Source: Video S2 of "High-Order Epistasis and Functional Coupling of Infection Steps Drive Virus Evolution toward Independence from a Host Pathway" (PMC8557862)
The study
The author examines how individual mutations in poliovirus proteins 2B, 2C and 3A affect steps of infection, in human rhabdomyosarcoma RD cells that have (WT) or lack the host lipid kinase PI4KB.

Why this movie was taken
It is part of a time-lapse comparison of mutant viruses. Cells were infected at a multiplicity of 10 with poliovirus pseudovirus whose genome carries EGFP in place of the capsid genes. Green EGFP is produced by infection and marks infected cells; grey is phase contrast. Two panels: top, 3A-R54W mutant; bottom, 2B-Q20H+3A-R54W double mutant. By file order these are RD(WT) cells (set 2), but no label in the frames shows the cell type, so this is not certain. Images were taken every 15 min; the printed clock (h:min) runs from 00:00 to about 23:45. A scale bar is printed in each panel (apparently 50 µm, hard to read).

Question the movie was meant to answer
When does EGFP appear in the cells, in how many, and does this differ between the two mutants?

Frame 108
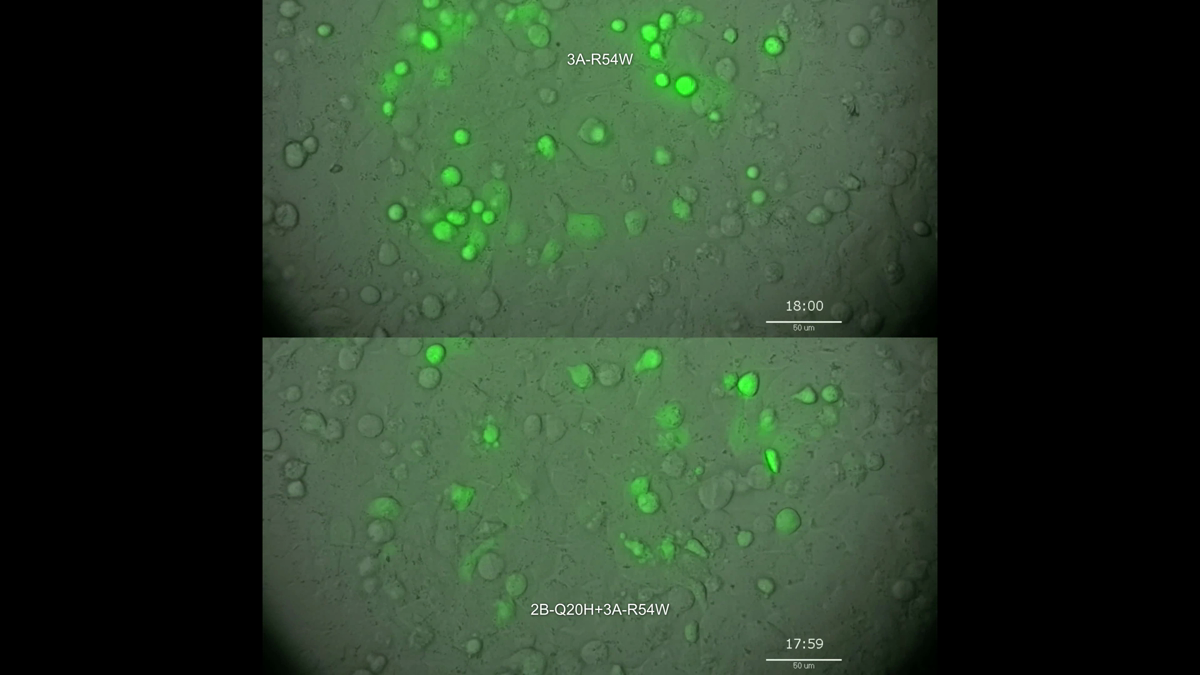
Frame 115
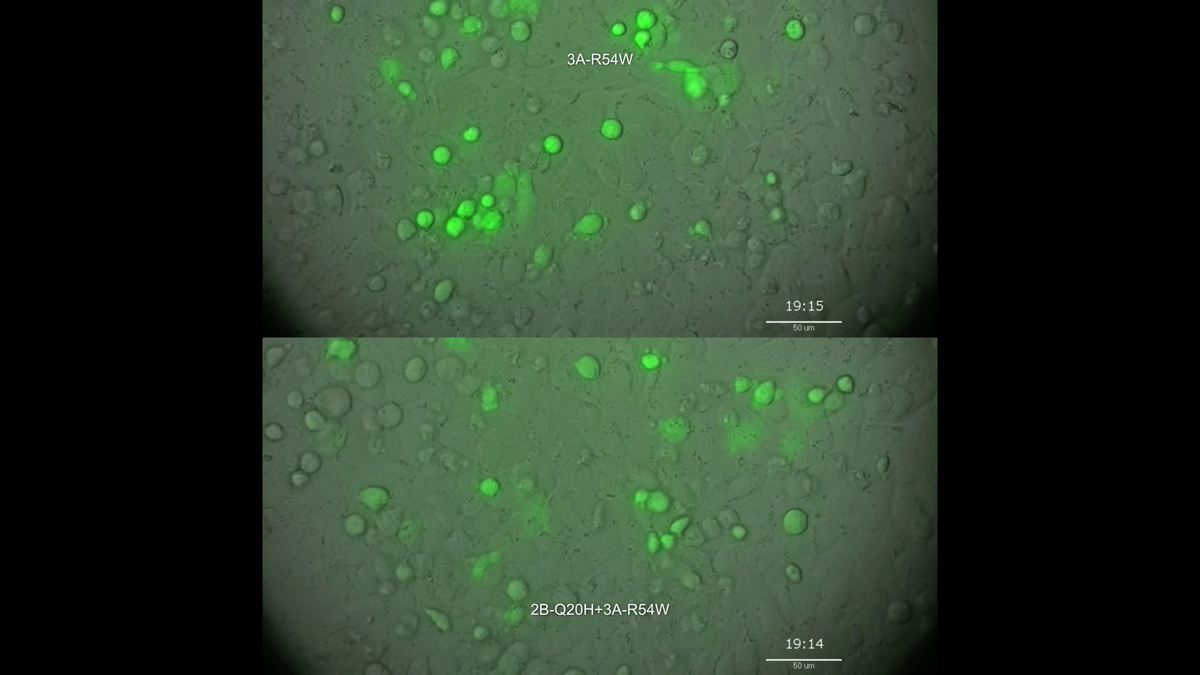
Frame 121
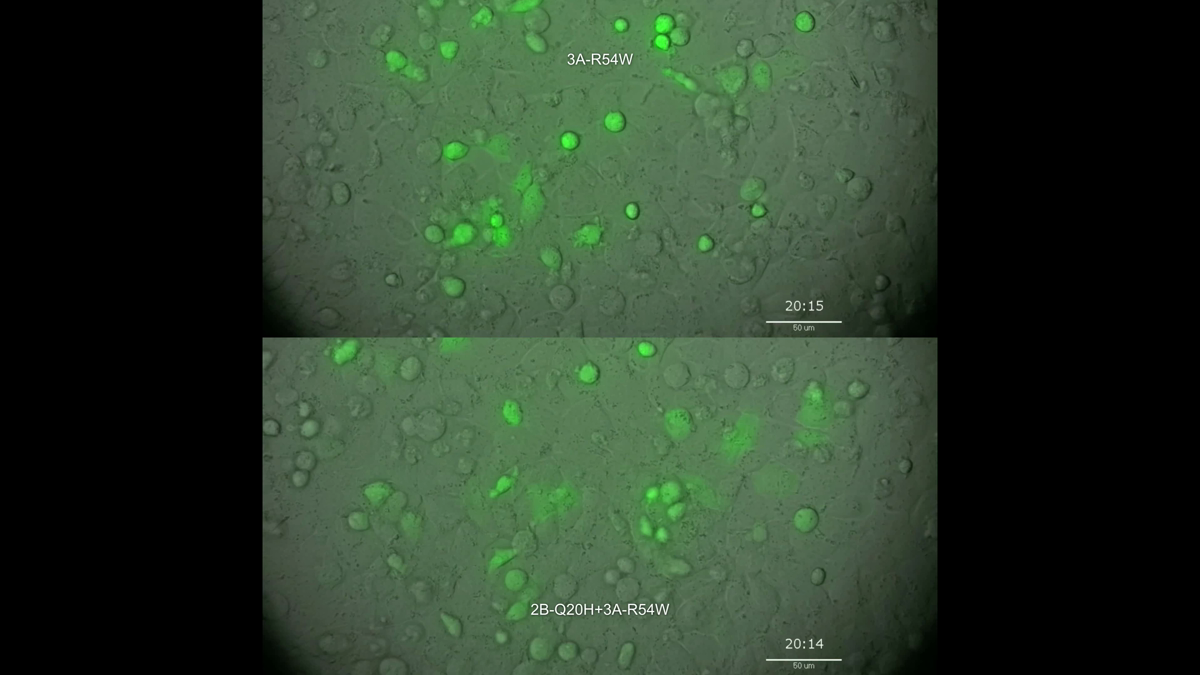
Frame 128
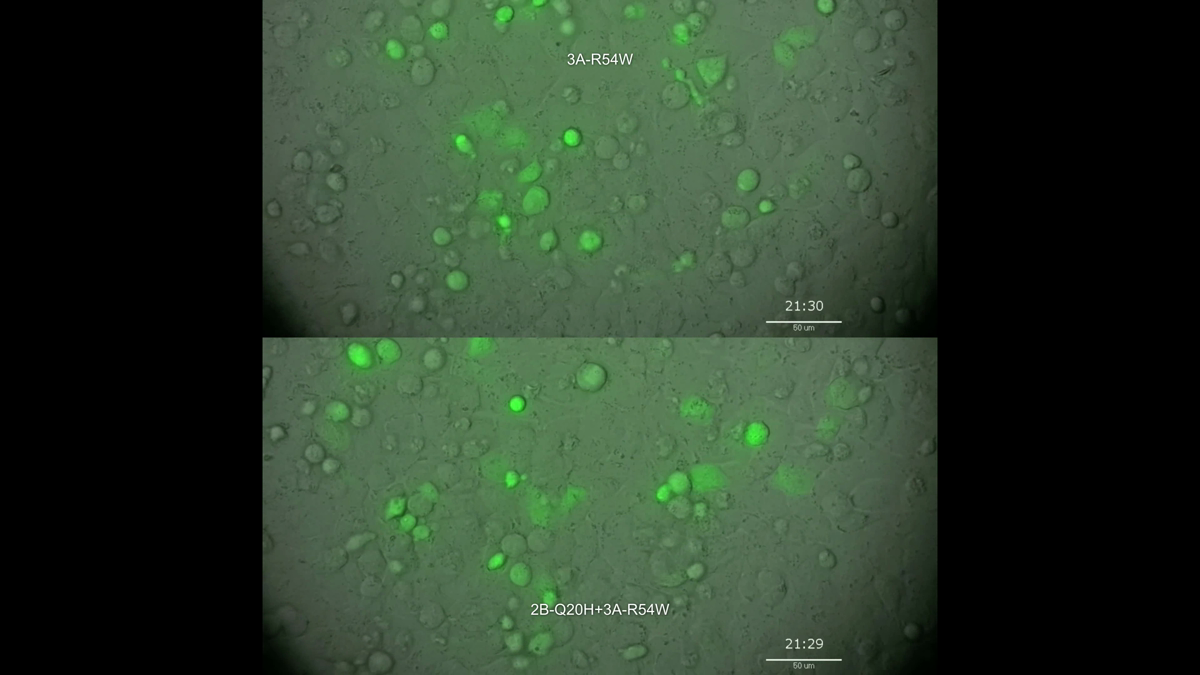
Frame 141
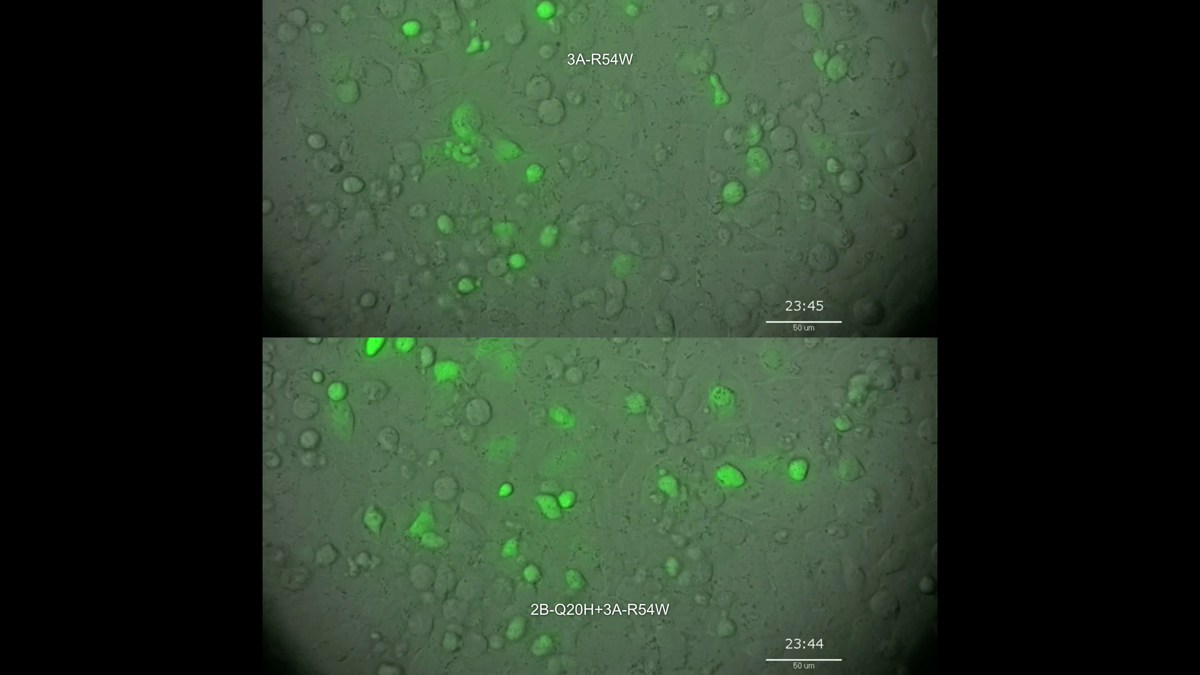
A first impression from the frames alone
Late second wave of flat expressers after 19 hours without capsid genes. Seen: after the minimum near 18:45, several flat double-mutant cells brighten slowly and the EGFP-positive share recovers to about 22-23%. Known: the genome lacks capsid genes, so new particles should not spread it, and multiplicity is 10. Inference: genomes may lie silent for more than 15 hours, late uptake of leftover inoculum may occur, or RNA may pass from dying cells in vesicles or debris. Trans-packaging by contaminating helper virus is another possibility. Latency longer than a usual lytic cycle would be notable.

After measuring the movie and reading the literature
A few cells light up very late
In one panel, seven cells were seen brightening with the virus's green reporter late in infection, four of them starting after about 19 hours, but similar late candidates occur with the other viruses, so this is more likely a slow tail of one infection than a second round; the cause was not tested.

No test of cause was possible: the movie has no wash, entry block, supernatant transfer or genome stain, and EGFP does not report when RNA entered a cell. What follows is a small observation with an inferred explanation.

The reporter virus lacks capsid genes, so an infected cell can glow and die but should not make infectious particles. Cells that first glow after 19 hours are therefore worth checking.

Seven late brightening cells were picked out by eye in the double-mutant panel. Four of seven start after about 19 h. The clearest lights up flat and in place at frame 119 and rises from -1 to 36 units between 19.5 and 21.5 h; another starts after 20.5 h. Only these two read about zero just beforehand. Two others begin near 18.5 and 16.5 h, and one could not be traced back. There is no sharp start at 19 h.

A second wave is not shown. The automatic detector finds 24 onsets in this panel, 17 before 8 h and 1 after 19 h, though it misses cells beside green ones. Green area does rise, from 14.5 to 16.5%, above frame jitter of 0.5 points, but two of six strips fall strongly. The quoted 22-23% cell share was not reproduced. Of five other RD(WT) panels, one rebounds, the triple mutant, helped by a very bright round object. The paper's own averaged counts for this mutant fall until about 22 h, with only a small uptick inside large errors.

Late onset is not special to this mutant: candidates at or after 17 h occur in all 8 panels measured, though they were not checked by eye elsewhere. In the paper's flow data, EGFP-positive cells rise between 8 and 16 h for 5 of 5 viruses, and the Methods mention no wash. Against this, the text reports a plateau near 12 h, there is no flow point at 24 h in these cells, and the positive share exceeds the Poisson 39% expected at MOI 0.5, which second-round spread could also explain.

I favour a slow tail of the first infection (about 65%), then sampling in a vignetted field (15%), and second-round transfer by any route (12%, capsid-free about 7% at most). The nearest paper opened, PMC8100109, already describes variable onset between single poliovirus-infected cells. What is left as new is four cells in one field. A closer paper on non-lytic spread, PMC11598947, was not opened.

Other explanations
(a) Sampling/geometry in a small vignetted field (about 15% as main account). For: green background about 16 at the sides, 27 in the centre; strips change in opposite directions. Against: at least 2 cells light up within the field without coming from its edge.
(b) Second-round transfer of the genome, by vesicles/debris or by capsid-encoding contaminant/recombinant (about 12% together; about 7% capsid-free). For: onsets follow many deaths; flow exceeds Poisson. Against: the flow rise begins before 16 h; no growing spread is seen. Not tested: nearness of late cells to dying donors, supernatant transfer, helper assay.
(c) Genomes silent inside cells from 0-1 h (about 5%): EGFP does not show entry time; no data.
(d) Display, focus, halo or autofluorescence artefact (about 3%). Against: local background 26-27 units over 18-24 h; cells rise while neighbours do not; the WT-virus panel in cells lacking PI4KB shows no visible green to 23:45 in the frames viewed.

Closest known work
Nearest opened: PMC8100109 (passages), single-cell GFP poliovirus time-lapse; start and midpoint vary between cells, attributed to unidentified cellular factors, recorded to 24 h. Same: asynchronous onset. Differs: isolated cells, GFP virus not a capsid-deleted pseudovirus. Left as new: only 4 hand-picked cells in one unwashed culture starting after about 19 h with a capsid-deleted reporter.
PMC12710768 (passages): EV-A71 capsid-supplied reporter particles, population signal maximal near 16 h; no single-cell late onset in passages read.
PMC7224179 (passages): poliovirus vesicles carry virions, both RNA strands and replication proteins; passages do not show capsid-free infection.
PMC8402707 (passages): encapsidated polio replicon, MOI 25; early times in passages read.
Not opened: PMC11598947 (opening only), non-lytic GFP-poliovirus spread insensitive to capsid inhibitors, the most relevant unread lead; PMC11054737 (opening only), flavivirus replicons in vesicles.

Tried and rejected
Duplicate frames as cause: removed, effect stays. Global brightening: background flat. Stated refuter (already weakly positive before 15 h): not met for 2 of 7 cells (about zero at 19.5 and 20.5 h); one begins near 16.5 h; the rest cannot be traced that far. Mutant-specific late onset: not supported (8 of 8 panels). Triple-mutant rebound as a clean replicate: rejected. Corrected from my first draft: S3 was viewed but not measured, so '3 of 3' was wrong. Checks gave no result. Searches for capsid-independent poliovirus transfer found no direct precedent. Not run, no calls left: hand check of late candidates in other panels, distance from dying donors, death counts, reading PMC11598947.

